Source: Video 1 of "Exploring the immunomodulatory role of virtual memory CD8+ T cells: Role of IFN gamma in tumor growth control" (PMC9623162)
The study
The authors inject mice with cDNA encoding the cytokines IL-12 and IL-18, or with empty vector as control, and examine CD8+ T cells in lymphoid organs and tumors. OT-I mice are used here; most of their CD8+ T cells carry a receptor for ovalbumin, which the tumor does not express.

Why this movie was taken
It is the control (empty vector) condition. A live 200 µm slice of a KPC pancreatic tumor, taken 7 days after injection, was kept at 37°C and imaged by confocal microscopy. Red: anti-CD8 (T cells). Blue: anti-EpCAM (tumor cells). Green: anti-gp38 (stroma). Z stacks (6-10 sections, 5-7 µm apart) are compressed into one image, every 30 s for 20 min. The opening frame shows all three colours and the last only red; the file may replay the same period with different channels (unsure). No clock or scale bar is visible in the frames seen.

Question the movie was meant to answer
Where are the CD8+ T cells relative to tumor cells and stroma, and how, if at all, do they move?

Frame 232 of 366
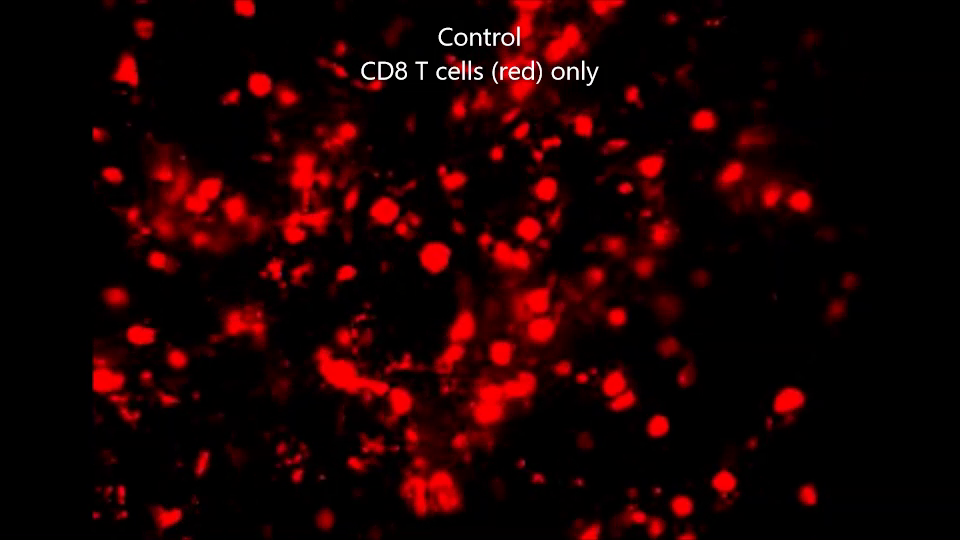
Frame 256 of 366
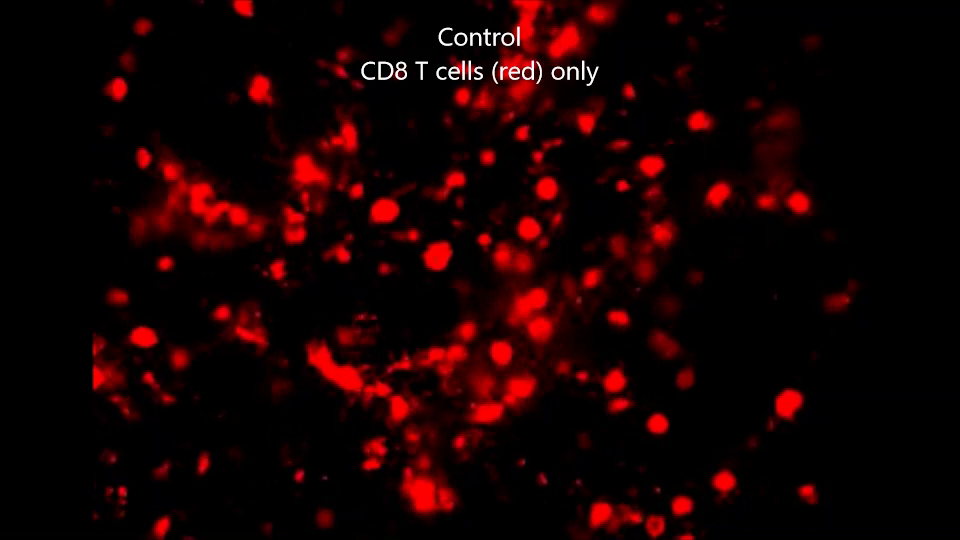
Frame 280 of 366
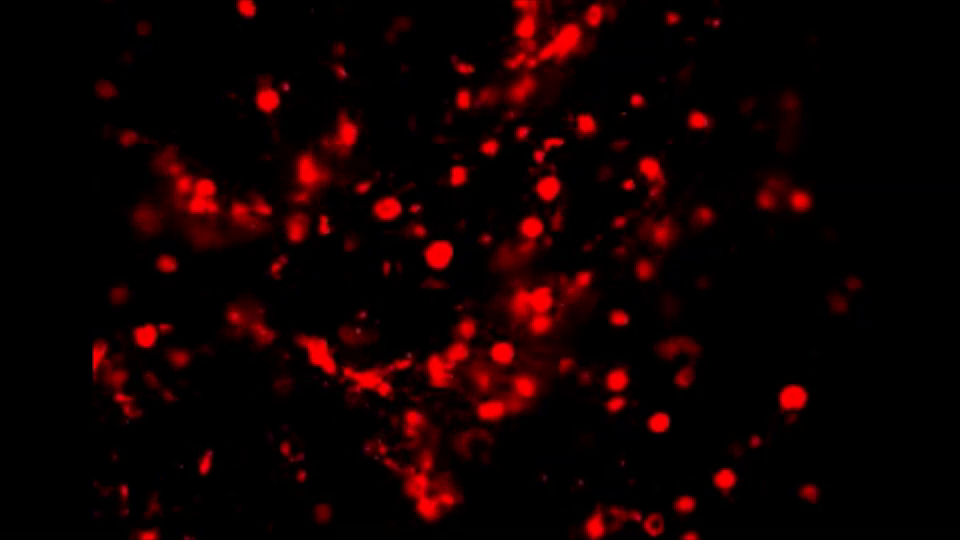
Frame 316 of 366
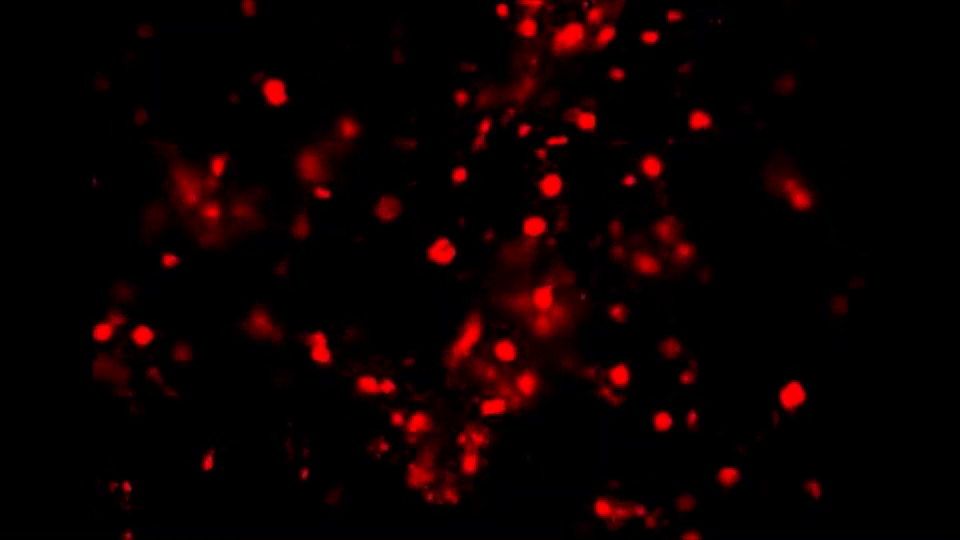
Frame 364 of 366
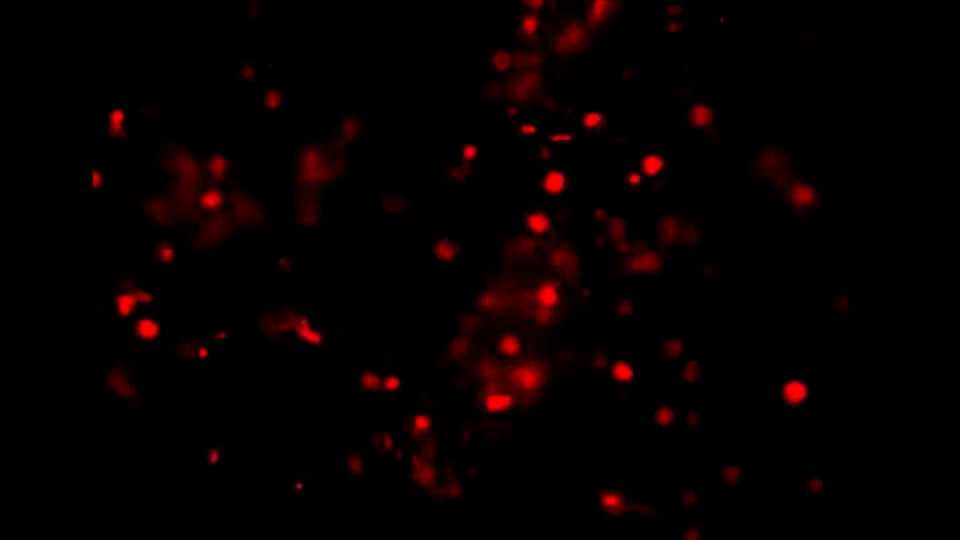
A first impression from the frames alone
A thin CD8-positive strand links a bright T cell to a blurred partner for about the last third of the film, and the bright cell ends elongated along it. Seen: from about frame 312 a faint strand joins a hazy CD8+ body to the bright cell. It lengthens by 332-343, persists at 353, and by 364 the bright cell is drawn out or forked along the same line. The notes describe only brief bridges that break almost at once and do not mention this one. Inference: it could be a retraction fibre or tethered uropod, a membrane tether between T cells, or a T cell stretched between two depths. If it is a tether, it would be a longer-lived contact than the weak jostling seen elsewhere.

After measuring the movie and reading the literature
Apparent thread between T cells is unproven
What looks like a lengthening thread between two T cells in a tumor slice is a short, beaded patch of CD8 signal that gets shorter, and a flattened movie cannot show whether it is separate small objects lining up or part of a cell.

Limits first. The deciding test, raw z sections, cannot be run. A second test went against my first reading: the three-marker pass does not prove that the spots are separate. Its dark gap (0-12 grey levels in 9 of 9 images) is what its display gives to pixels of that brightness; the gap is unusually dark in only 1 of 12 images.

The film plays one recording twice, 61 distinct images each, without blending. In the red-only pass, CD8 signal between a hazy and a bright body appears briefly at frames 310-315, weakens, and is present in all 12 last images. Blur of two bodies fails to explain it in 4 of 4 fits. So something is there.

It does not behave as the first reader described. It is beaded: two peaks in 8 of 12 red-only images, with the gap at 0.32-0.57 of the dimmer peak in 9 of 9 images before they close up. It shortens: the bodies go from 60 px apart to 30, against a T-cell width of about 20 px. The bright body was two-lobed earlier.

How ordinary is it? Gap brightness is ordinary: in 82 control pair-images the median ratio is 0.37 and 56% are at least 0.32. Apparent persistent bridges occur in 17 of 83 other pairs here and 259 of 632 in the second film, a crude count. The final elongation is not ordinary: 0 of 18 other round cells reached that aspect ratio. It coincides with bead 2 brightening and joining the core, which fits a neighbour merging in projection or a projection being drawn in. The bright area falls to 0.43, against a median of 0.57 in 32 others, with 14 of 32 falling as far.

I favour separate CD8+ objects aligned in a flattened image (about 60%, inferred). A projection of the bright cell is the main rival (about 22%): bead 2 stays 18-24 px from the core in 8 of 8 images. A two-cell tether is about 8%: a dim link cannot be excluded, but nothing shows tension. Cause, depth and contact are untested, and this is one event in one movie.

The source paper reports speed and location; the passages, Figs 8 and 9 and the supplement text show no such structure. Supplementary figure images could not be opened. T-cell elongation in tumors is known (PMC7387409). Nothing new is established.

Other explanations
Projection or uropod of the bright cell, with bead 2 as its end: about 22%. For: bead 2 follows the core at about one cell diameter in 8 of 8 images (u49-56) and then merges; b2-core signal is always higher than bead-to-bead signal (12 of 12 images). Against: does not cover the bead 1 half; no membrane marker.
Tether or retraction fibre joining two cells: about 8%. For: signal in the gap in all 12 last images; the display cannot exclude a dim link. Against: shortening and no sign of tension; gap brightness is ordinary for neighbouring spots.
One T cell stretched between depths: about 3%. Against: centroids about 60 px apart at u42, about three T-cell diameters, and several peaks.
Blur or compression only, nothing in the gap: about 2%. Against: two-body fits fail in 4 of 4.
Other: about 5%.
Dimming is a contributor: the bright body's area falls to 0.43; among 32 other cells the median is 0.57, and 14 of 32 fall to 0.43 or less. It is common but a little stronger than the median; my earlier 'equals the median' included the body itself and was wrong.

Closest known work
Nearest opened: PMC7387409 (passages): intravital OT-I T cells in melanoma elongate, with lamellipodia and short uropods at the periphery (elongation index 1.60 against 1.31 in the core). Same: CD8 T cells changing elongation in tumor. Differs: in vivo, cytoplasmic GFP, antigen-expressing tumor; no two-cell strand in the passages read. Left as new: nothing established; one unresolved beaded patch.
PMC6143661 (opened, passages): ICAM-1/LFA-1 CD8 clustering in tumors; clusters, no thread in the passages read.
PMC9786993 (opened, passages): migrasomes of about 2 µm (0.5-3 µm) on 50 nm retraction fibres; beads on a fibre are a known kind, but at that diameter the fibre would be below this microscope's resolution, and no scale is available to size the beads.
PMC4600956 (opened, word search for uropod, tether, protrusion, elongat found no match): resident T cells in tumor slices.
PMC7869423 (not opened, abstract): nanotubes in the immune system. PMC9913970 (not opened, abstract): IL-18R and CD8 motility in pancreatic tumor.

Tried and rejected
Withdrawn after checking: 'near-black gap in the three-marker pass proves separate spots' (display curve explains it); 'shrinkage equals the median of other cells' (0.43 against 0.57 in 32 others). Rejected: frame blending; blur of two bodies only. Dropped: first bridge count (mixes touching cells and clumps); blue signal on bead 2 as EpCAM identity (too faint, partly sampled on the wrong pixel). Field drift of about 6 px over u31-60 moves both bodies alike and does not cause the approach.

